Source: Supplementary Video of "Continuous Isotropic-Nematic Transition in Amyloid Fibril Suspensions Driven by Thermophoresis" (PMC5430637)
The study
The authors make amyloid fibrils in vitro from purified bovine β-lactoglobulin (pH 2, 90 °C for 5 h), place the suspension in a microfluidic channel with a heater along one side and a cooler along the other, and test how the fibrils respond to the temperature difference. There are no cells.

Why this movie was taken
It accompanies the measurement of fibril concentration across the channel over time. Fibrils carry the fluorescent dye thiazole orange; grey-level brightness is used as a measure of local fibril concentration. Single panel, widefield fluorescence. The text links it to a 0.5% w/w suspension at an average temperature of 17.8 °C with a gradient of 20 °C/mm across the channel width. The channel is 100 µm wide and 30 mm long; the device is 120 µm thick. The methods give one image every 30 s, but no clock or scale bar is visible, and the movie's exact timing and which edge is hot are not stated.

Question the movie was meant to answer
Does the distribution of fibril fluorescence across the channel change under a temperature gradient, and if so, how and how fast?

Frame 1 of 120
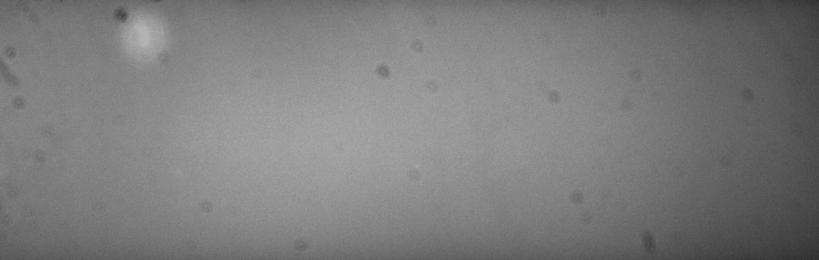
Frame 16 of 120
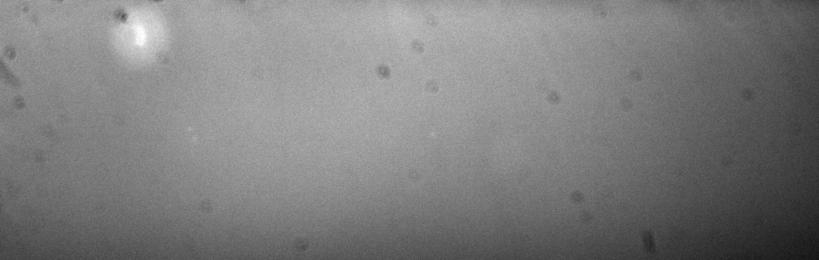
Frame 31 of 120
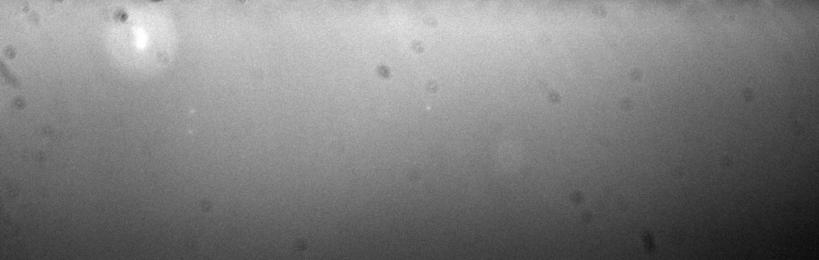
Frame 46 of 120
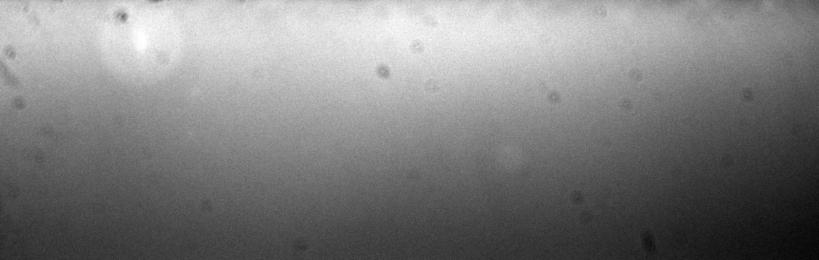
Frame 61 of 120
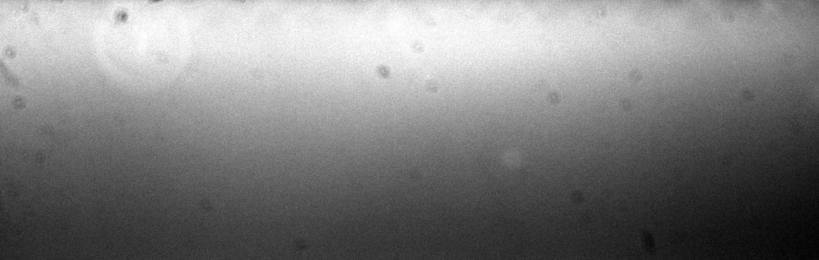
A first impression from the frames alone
The clusters may move as markers embedded in the fibril mass, keeping a nearly constant share of fibrils between them and the enriched wall. Seen: the specks go from just under 60% of the width from the enriched wall (frames 7-11), to about 40% (frame 31), to about 30% (frames 58-65), where they stall as the band's growth slows. By eye, the share of total signal between speck and wall stays a little over half at all three times, although the distance halves. Inference: this is expected if the clusters are carried by an entangled fibril network being compacted toward the wall. A free cluster with its own thermophoretic drift should keep moving when fibril drift and back-diffusion balance, because that balance cancels the net fibril flux and not the drift of a single particle. This would explain the stall without requiring a special resistance at the band's edge, and would make the slow relaxation resemble consolidation of a soft network rather than dilute drift and diffusion. The estimate is by eye, from grey levels that are partly saturated and not corrected for illumination. The two specks start at nearly the same width, so they are close to one test.

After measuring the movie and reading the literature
Clumps outrun the fibrils around them
In one movie of a heated channel, all seven traceable moving clumps drifted to the hot wall faster than the measured fibril mass, so they did not keep a constant share of fibrils ahead of them; why they slow down later is not settled.

If the clumps ride in the fibril mass like raisins in shrinking dough, the amount of fibril between a clump and the hot wall should stay fixed. That is the test the idea needs. It could be run only on a display movie with unknown background and no depth, and it came out against the idea.

The first reader placed the two clumps well: 60%, 41% and 28-30% of the width from the wall. They slow rather than stop. The share of fibril light ahead of them is not constant. It falls from about 0.615 to 0.55 and to 0.48-0.50 at frame 65. It falls in 7 of 7 moving tracks that beat a matched null, one marginally; an eighth, too faint to count, falls as well. An artificial perfect marker was recovered at constant share, and the paper's own profiles also give a fall.

Two results pull the other way. Calling nearly all final cold-side light background almost flattens the two faint lower tracks and makes the eighth rise, though the best track still falls. And two other spots shift slightly coldward; they may be stuck objects changing focus.

So, in the recorded signal, clumps outrun fibrils: 1.5-1.6 times in four tracks, 2.1 in a fifth. Whether they are coupled to the fibrils is untested. Clumps passing a place late are slower than one passing early in material no denser (1.2-1.3 against 1.8 px/frame at y=125), which argues against a fixed free drift or a special barrier at the band edge. But this sets one bright clump against two faint ones, perhaps at other depths. The slowing fits fibril drift, elapsed time and fibril gradient about equally.

A further check weakens the single-network picture. Three clumps with nearly equal shares at frame 42 separate to 0.446, 0.469 and 0.481 by frame 74, and near the same place and frame one moves at 1.53 and the others at 1.14 and 0.98 px/frame. They do not move in lockstep.

Own thermophoresis with an opposing push from the fibril gradient, weak convection, changing heating and wall-held network drag all remain open. Two clumps jitter together along the channel (r=0.97), so the sample moves in more ways than cross-channel drift.

The paper does not track clumps. The nearest work opened, on alpha-synuclein, already shows that aggregate form changes drift in dilute samples. What remains new is one movie's worth of clumps outrunning the fibril signal: a correction and a small lead.

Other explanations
Each overlaps with others; figures are rough.
1. Strict network marker hidden by background or wall-bound fluorescence. For: 40 levels, or a 30% immobile part, brings F and G ratios to 1.10-1.13. Against: R and L stay near 1.3, K 1.8; the paper plots the cold side at about 0.16%, not zero, though no dark subtraction is stated. About 10%.
2. Network held at floor and roof, mid-depth clumps faster. For: ratio near 1.5 in 4 tracks. Against: K 2.1, rising ratio, unequal speeds; depth unknown. About 12%.
3. Own thermophoresis minus a push down the fibril gradient. For: R2 0.85; differing clump speeds; particles move to lower polymer concentration in PMC11194826. Against: same R2 as time alone. About 30%.
4. Weak convection, or changing heat gradient. For: R and L share along-channel jitter, r=0.97, 38 frames; hot-side blob defocuses and cold-side spot focuses, and spots S and B shift coldward. Against: paper calls convection negligible, without tracer test; focus drift could explain the focus changes. About 25%.
5. Constant free drift or local-viscosity braking alone: disfavoured by the same-place comparison, unless faint clumps differ in depth or kind. About 13%.
6. Mistracking of all tracks: rejected by the synthetic control; the faint tracks remain weaker evidence.

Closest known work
Nearest opened: PMC4794802 (passages): alpha-synuclein monomers, oligomers and fibrils, fibrils having a smaller thermal diffusion coefficient. Same: aggregate form changes drift. Differs: dilute, different protein, no clumps tracked inside a fibril suspension. What is left as new: seven clumps in one dense beta-lactoglobulin suspension outrunning the fibril signal.
PMC5430637 (opened, source): same movie; no clump tracking.
PMC11194826 (opened passages): particles move down polymer and nanoparticle gradients; isothermal, not amyloid.
PMC5512737 (opened passages): vesicle thermophoresis and separation of mixtures; no fibril medium.
PMC7597233 (opened passages): review noting free convection may occur in such devices.
PMC13230256 (search abstract only): semidilute polymer in temperature gradients; no tracers mentioned.

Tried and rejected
Saturation as the cause: negligible before frame 62, fall already present. Image drift: dust shifts are small. Tracker bias: synthetic marker recovered. Offsets 15 and 30: R, L, F, G, K still fall; H flat at 30. Offset 40: nearly flat for F and G, H rises, R and K fall. Gamma 1.3 weakens the fall, gamma 0.7 strengthens it. Strict lockstep: R, L and K separate after frame 42. My first filing called the slowing a sign of coupling; lowered, because time alone fits as well and K disagrees. R and L beyond about frame 80 and F beyond frame 72 not used.

